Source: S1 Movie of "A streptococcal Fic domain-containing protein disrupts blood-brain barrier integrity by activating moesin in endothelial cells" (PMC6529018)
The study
The authors study BifA, a Fic domain-containing protein of the bacterium Streptococcus equi subsp. zooepidemicus, which can cause meningitis. They test its role in infected mice and its effects on cultured human brain microvascular endothelial cells (hBMECs), used as a model of the blood-brain barrier.

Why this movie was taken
It is one of two movies of hBMEC monolayers given purified BifA; companion movies show monolayers given the BifA H247A mutant or DMEM only (mock). Cells were grown for 7-9 days to confluence on glass-bottom plates, then BifA was added at 10 µg/ml in DMEM and the cells were kept at 37°C in 5% CO2. Single panel, greyscale, no fluorescent marker described, 20×/0.50 objective. Red arrows mark positions chosen by the authors. The red number at top left is time in minutes according to the caption, running from 0 to 334; the methods instead state one image every 30 s for 300 min, so the exact timing is uncertain. Scale bar 50 µm.

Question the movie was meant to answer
Does the appearance of the endothelial monolayer change over time after BifA is added, and if so when, where and how?

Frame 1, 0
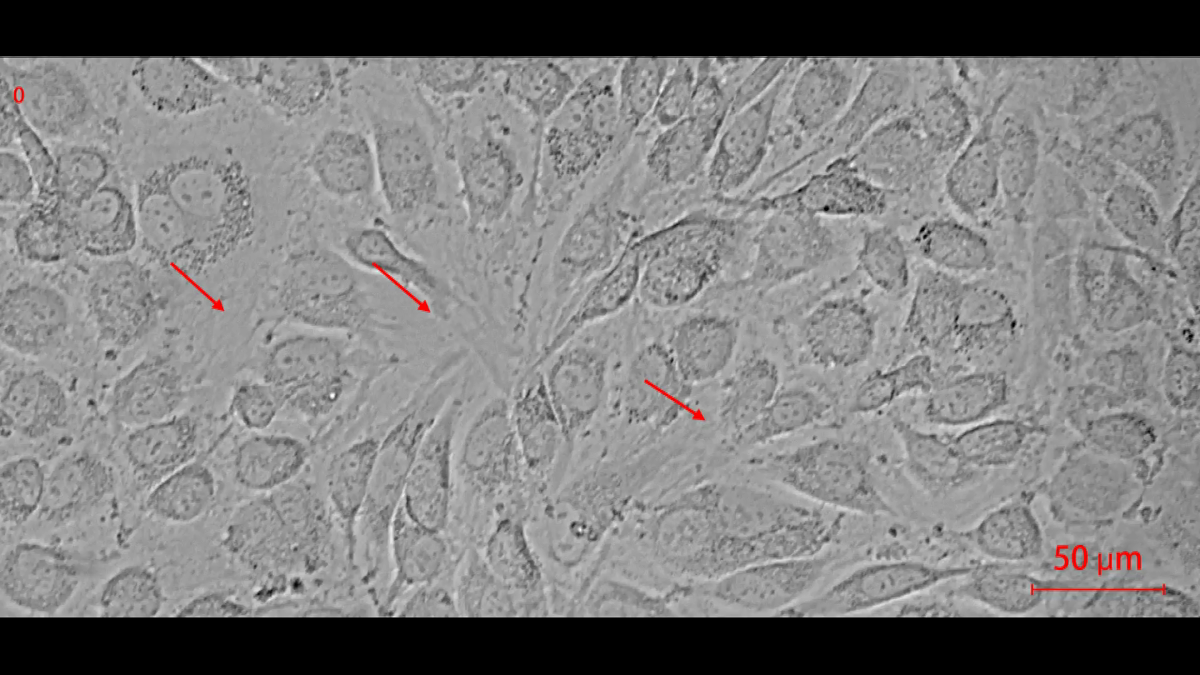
Human brain microvascular endothelial cells form the wall of brain capillaries. Tight and adherens junctions seal neighbouring cells together, while cortical actin and actomyosin tension set how far each cell spreads and how hard it pulls on those junctions. Blood-borne bacteria must cross or loosen this layer to reach the brain. Fic-domain enzymes in other bacteria often modify host proteins, including Rho GTPases that control actin, and H247 is presumably BifA's catalytic histidine. The experiment asks whether purified BifA, without bacteria, changes the monolayer.

At the start the cells are well spread and look healthy. Their flat bodies reveal oval nuclei with nucleoli, surrounded by granular cytoplasm; the darkest granules, clustered around some nuclei in the close-up, are probably lysosomes or lipid droplets. Thin, nearly featureless cytoplasm appears to bridge the spaces between cell bodies, including those at the arrows, and I see no clear open gaps. The layer is not uniform: elongated cells converge on a streaked focus near the middle arrow, perhaps already under tension, while rounder cells lie elsewhere. Unlabelled contrast comes from refractive index and thickness, so it cannot show whether junctions are sealed. This is the baseline for judging retraction or gaps.

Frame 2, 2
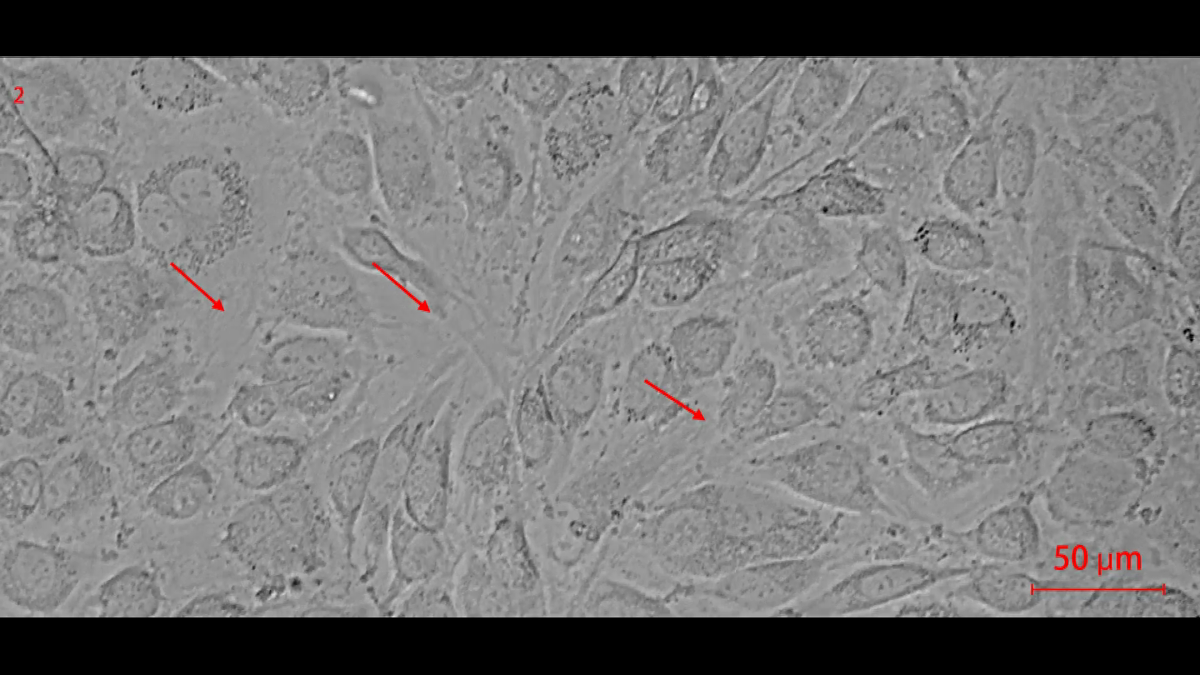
The monolayer holds its shape over these first two minutes. Cell bodies keep their outlines and neighbours, thin cytoplasm still appears to span the spaces at all three arrows, and the streaked focus near the middle arrow has neither tightened nor opened. Only the granules inside cells shift slightly around the same nuclei, which fits ordinary organelle traffic along microtubules in living cells. Some cell edges look fainter, but this softening is widespread without matching movement of the margins, so a small focus change is likelier than cell thinning.

BifA therefore causes no visible immediate contraction here. Fast agonists such as thrombin can make other endothelial layers contract within minutes through RhoA and myosin. If BifA must first enter cells and modify a host protein, a lag would be expected, though early signalling could already be under way unseen.

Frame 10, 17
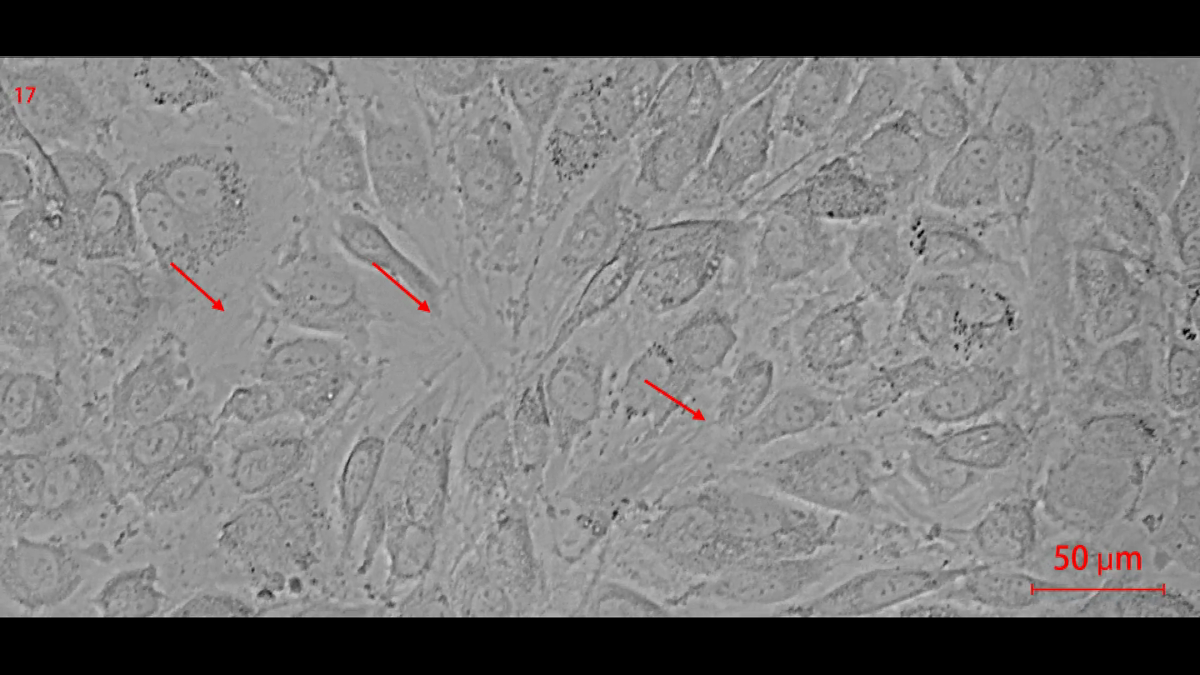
The monolayer stays continuous over these fifteen minutes, but a few cells begin to adjust their margins. Below the streaked focus, one spindle-shaped cell gains a narrower, sharper outline by about clock 9 and keeps it. Beside the lower arrow, a cell body looks more compact, and toward the far side of the layer the lower edge of another cell gradually becomes better defined. These cells are probably drawing in slightly or thickening at their edges as cortical actomyosin tension shifts. Because neighbours do not all change together, this looks like local remodelling rather than a layer-wide contraction, though a focus change could sharpen some outlines.

Thin cytoplasm still appears to span the spaces at all three arrows, and I see no clear gap. The dark granules stay clustered around the same nuclei, so the cells keep their internal organisation. Confluent endothelial cells also fidget without any toxin, so these small changes cannot yet be credited to BifA.

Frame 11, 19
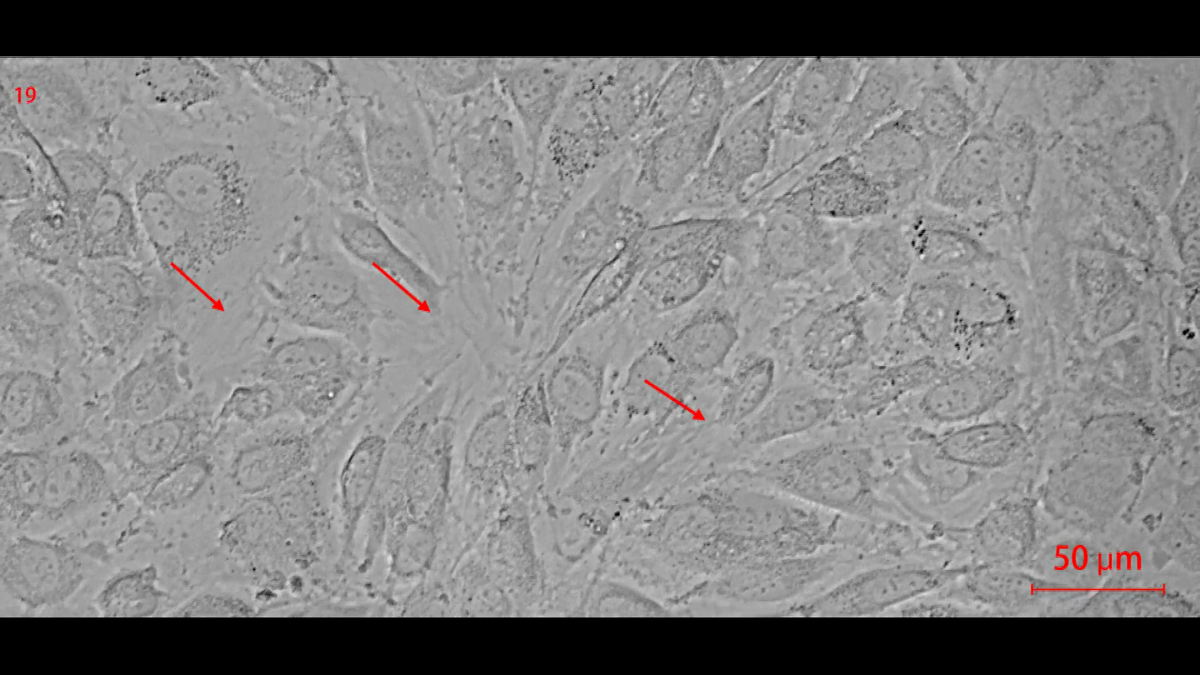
The monolayer holds its arrangement over these two minutes, with no sign that BifA has triggered a coordinated contraction. Cells keep the same neighbours, thin cytoplasm still appears to span the spaces at all three arrows, and the spindle-shaped cell below the streaked focus is no narrower than before. The margin adjustments noted earlier have therefore neither spread nor visibly progressed.

Inside the cells, the dark granules make only small local moves. The curved row bordering one nucleus in the close-up keeps its shape while individual granules shift slightly, so these organelles are probably held near the nucleus by the cytoskeleton and jostled by motors. Two adjoining cells nearby change in nuclear clarity, one sharper and one fainter, without clear movement of their borders. Small changes in cell height or focus could explain this, so I would not read it as nuclear damage. Any action of BifA on actin or junctions remains below what this unlabelled view can show.

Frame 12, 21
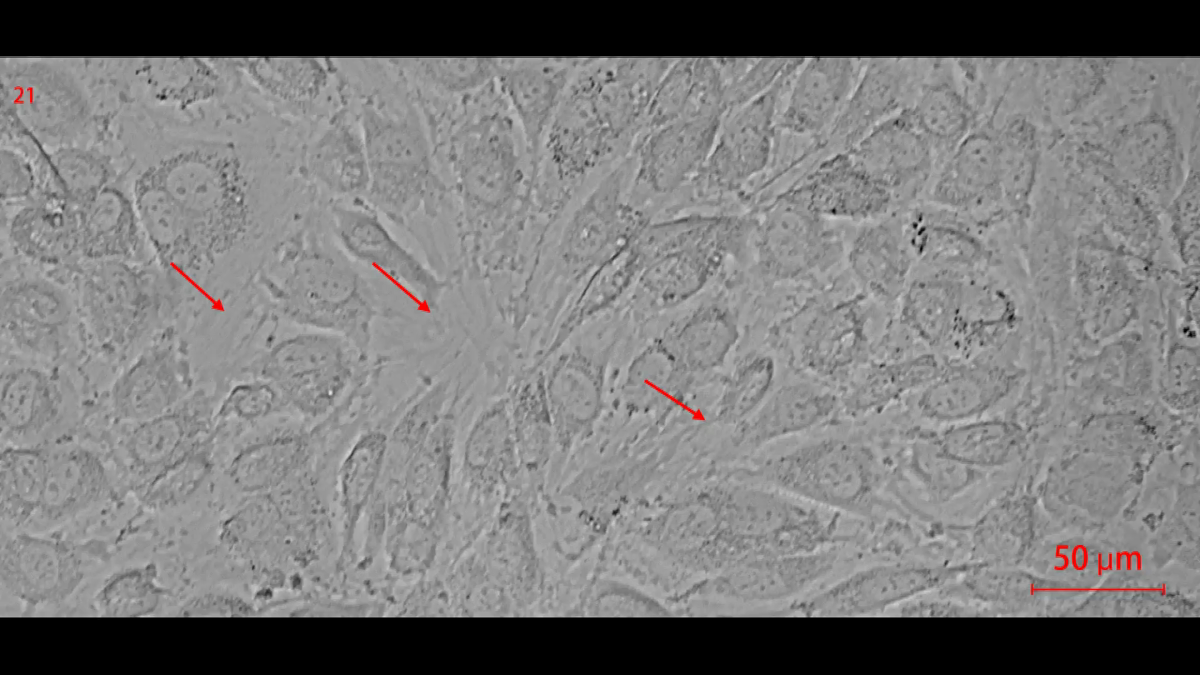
The monolayer again holds its arrangement, so about twenty minutes of BifA has not set off a visible loss of cell spreading. In the close-up, the lens-shaped cell keeps its margins and its neighbours, and the large flat cell beside it covers the same area, with no gap along their borders. Thin cytoplasm still appears to span all three arrowed places. The streaks of the focus near the middle arrow stand out a little more, but the surrounding cell bodies have not been drawn inward, so I would not read this as rising tension.

The curved row of dark granules stays beside the same nucleus, suggesting that the cytoskeleton still holds these organelles in place. Some outlines and nuclei sharpen while others fade without moving, which fits slight changes in focus or cell height. BifA's effect, if one is developing, is probably still molecular or too small to change cell shape; junction leakiness cannot be judged here.

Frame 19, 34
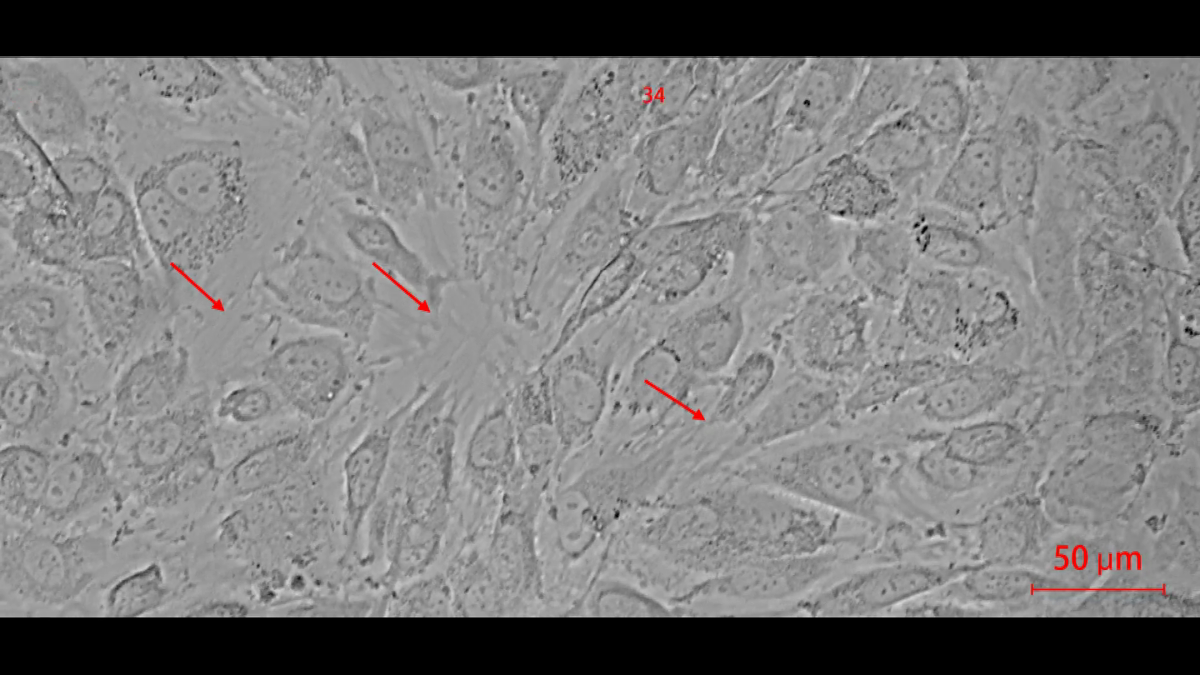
The monolayer remains continuous, but individual cells are now reshaping more clearly. In the upper part of the layer, a granule-rich cell draws in its elongated side and becomes a compact polygon, mostly by about clock 30, then holds that form. Another cell, next to the darkest granule cluster, settles into a smaller, sharply bounded oval. Both probably shorten as actomyosin tension overcomes adhesion at their margins. Elsewhere in the close-up, a cell border shifts toward its neighbour and the cell becomes more triangular, so some margins advance while others retract.

At the middle arrow, the tapering cell develops a fine edge at its tip, bordering a smoother area of the focus. This could be a thin lamella rearranging or the first sign of withdrawal, but I cannot call it a gap. Thin cytoplasm still appears to span the other two arrowed places. The local, mixed responses could reflect early BifA action or ordinary motility; the mutant and mock movies are needed to decide.

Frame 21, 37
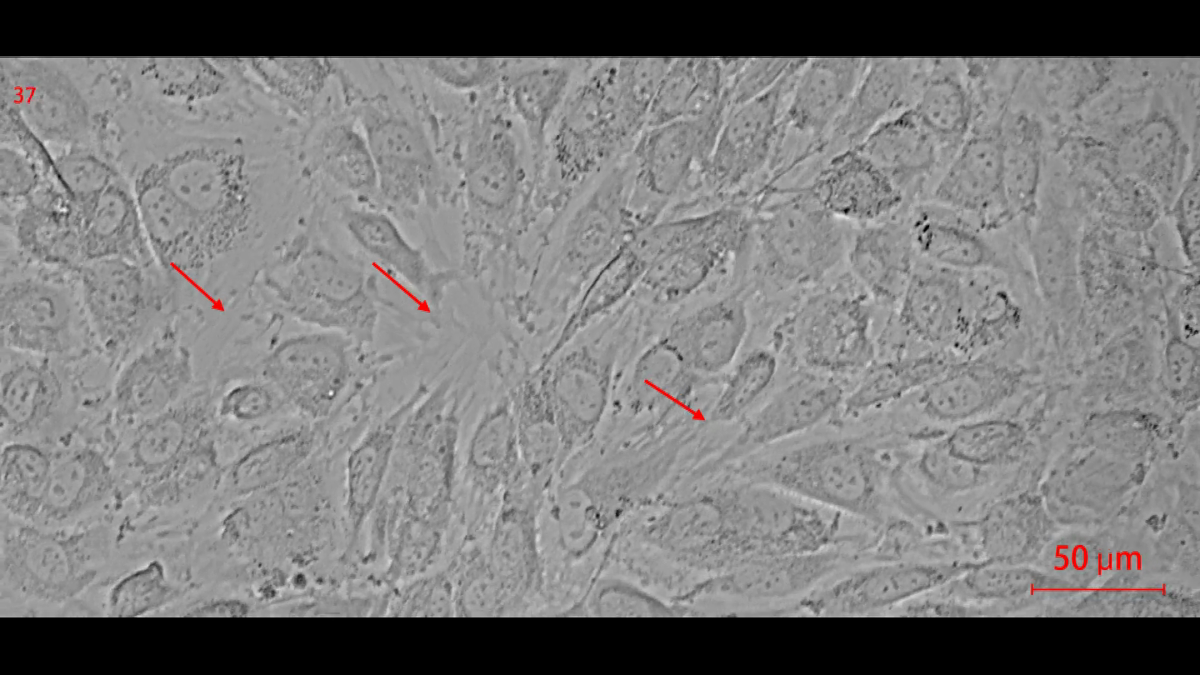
The monolayer pauses rather than building on the reshaping seen by clock 34. The granule-rich cell that drew in to a compact polygon neither rounds further nor respreads, and the tapering cell near the middle arrow keeps its tip against the smooth part of the focus. That edge has not withdrawn, so it gives no support yet for progressive retraction. Thin cytoplasm still appears to span the other two arrowed places.

Toward the far side of the layer, a smooth, angular patch lies between several cells. It was already there at clock 34 and does not widen, so its neighbours are not visibly pulling apart. It could be a very thin lamella or a small bare area; unlabelled contrast cannot decide. Granules and nuclei in nearby broad cells sharpen and fade without their borders moving, probably from focus or cell height. Tension and adhesion therefore seem roughly balanced, with no layer-wide contraction attributable to BifA so far.

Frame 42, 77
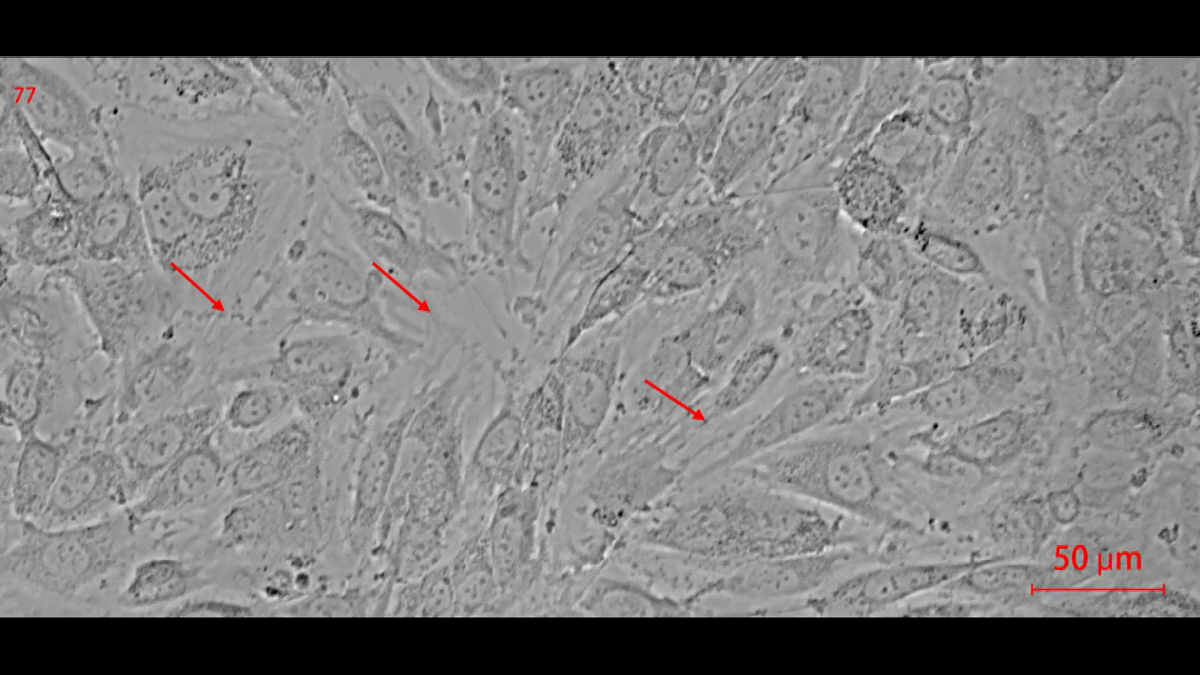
Individual cells in the monolayer have resumed shortening, and retraction is clearest in the granule-rich cell, so its earlier pause was temporary. By about clock 50 this cell pulls away from one neighbour and rounds up, leaving a thin straight strand behind. It then stays compact, with a high-contrast rim that suggests a thicker edge. The strand is probably a retraction fibre, membrane still anchored where adhesion holds while actomyosin draws the body in.

At the middle arrow the cells first repair and then loosen again. By about clock 43 streaked, ridged cytoplasm has spread across the smooth patch seen at clock 34, so that patch was transient; only after about clock 65 do the streaks thin out and a smooth area return between the tapering cell ends, crossed by a few fine lines. In other endothelia, confluent cells normally protrude and withdraw local lamellipodia (PMC4320108), so this cycle alone does not point to BifA. I cannot yet tell thin cytoplasm from bare substrate there.

Later, mainly after clock 60, a broad granular cell near the lower arrow gathers into a sharper-edged polygon, and several spindle-shaped cells below the focus gain crisper margins. More cells are contracting without a layer-wide collapse, which would fit delayed BifA action or ordinary motility.

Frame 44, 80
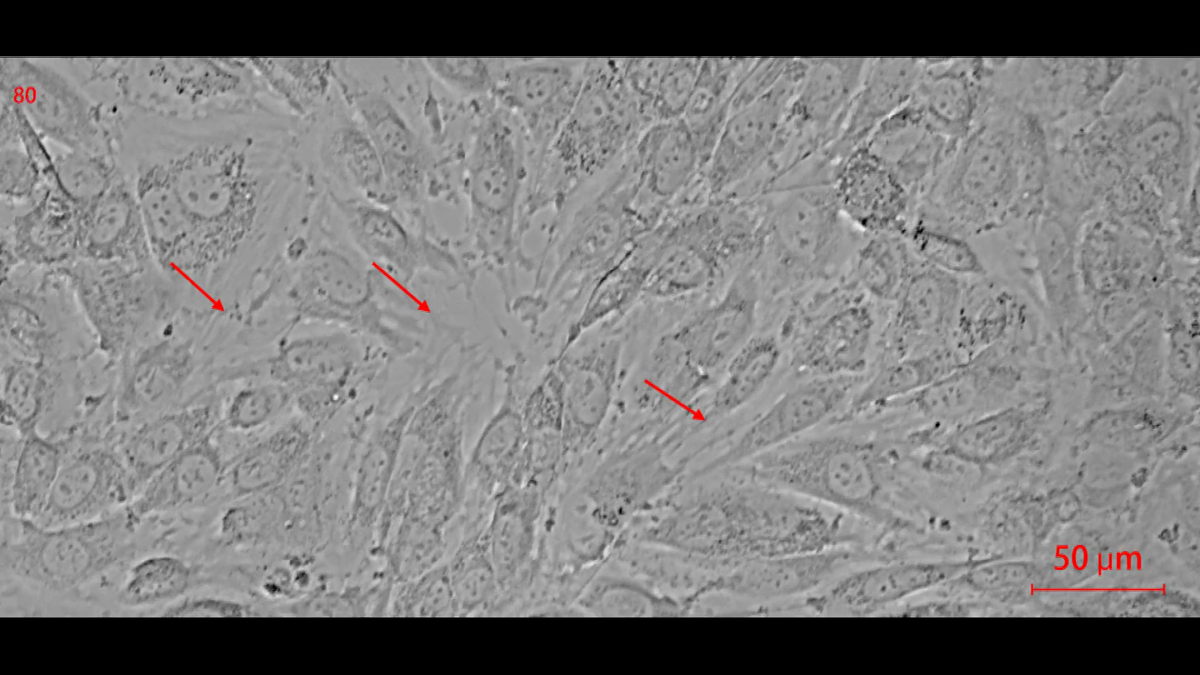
The monolayer mostly holds its shape over these three minutes, so the shortening seen by clock 77 continues neither as a rapid wave nor as immediate respreading. The granule-rich cell stays compact, and its thin strand still reaches across the space it vacated. Some adhesion therefore probably still anchors that membrane while cortical tension holds the body in. The broad granular cell near the lower arrow also keeps its polygonal outline.

At the middle arrow, the smooth area persists between tapering cell ends, and the fine lines crossing it become harder to see. Thin processes may be withdrawing or flattening there, but the bordering cell bodies do not clearly move apart, so I would not call this an opening gap. In the close-up, a small rounded cell or cell fragment and several neighbouring edges fade without changing position, which fits focus better than spreading. Contraction under BifA, if BifA is the cause, remains slow and cell by cell.

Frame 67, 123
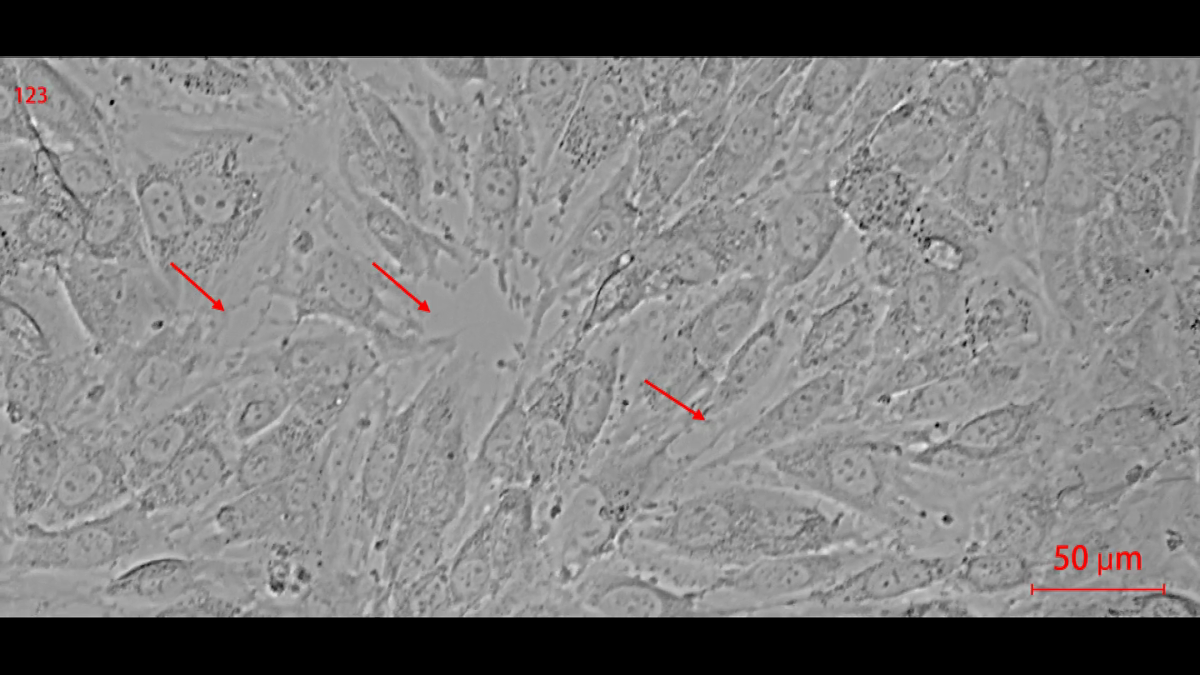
The monolayer now opens at the middle arrow, where retraction has changed how neighbours meet. Most of the opening happens between about clock 80 and 105: the tapering cells draw back their tips, the fine lines between them disappear, and the featureless area grows from roughly 400 to 650–700 µm². From then to clock 123 it holds that size, bordered by ragged, concave edges with short spikes. A gap is now likelier than the thin lamella I left open earlier, though a very thin sheet could still be invisible. Actomyosin tension has probably outpulled adhesion where converging cells already strained the layer, until the remaining anchors, perhaps the spikes, balanced it again.

Near the left arrow, a cell margin becomes scalloped beside a small smooth patch by clock 123, perhaps a second opening beginning. The lower arrow remains ambiguous.

The granule-rich cell stays compact and its strand is barely visible, so that anchor has probably released or thinned. Its small oval neighbour shortens and turns bright inside, mostly after clock 100, suggesting rounding or early death. Most cells remain spread, so loosening is local. Delayed BifA action fits, but needs the controls.

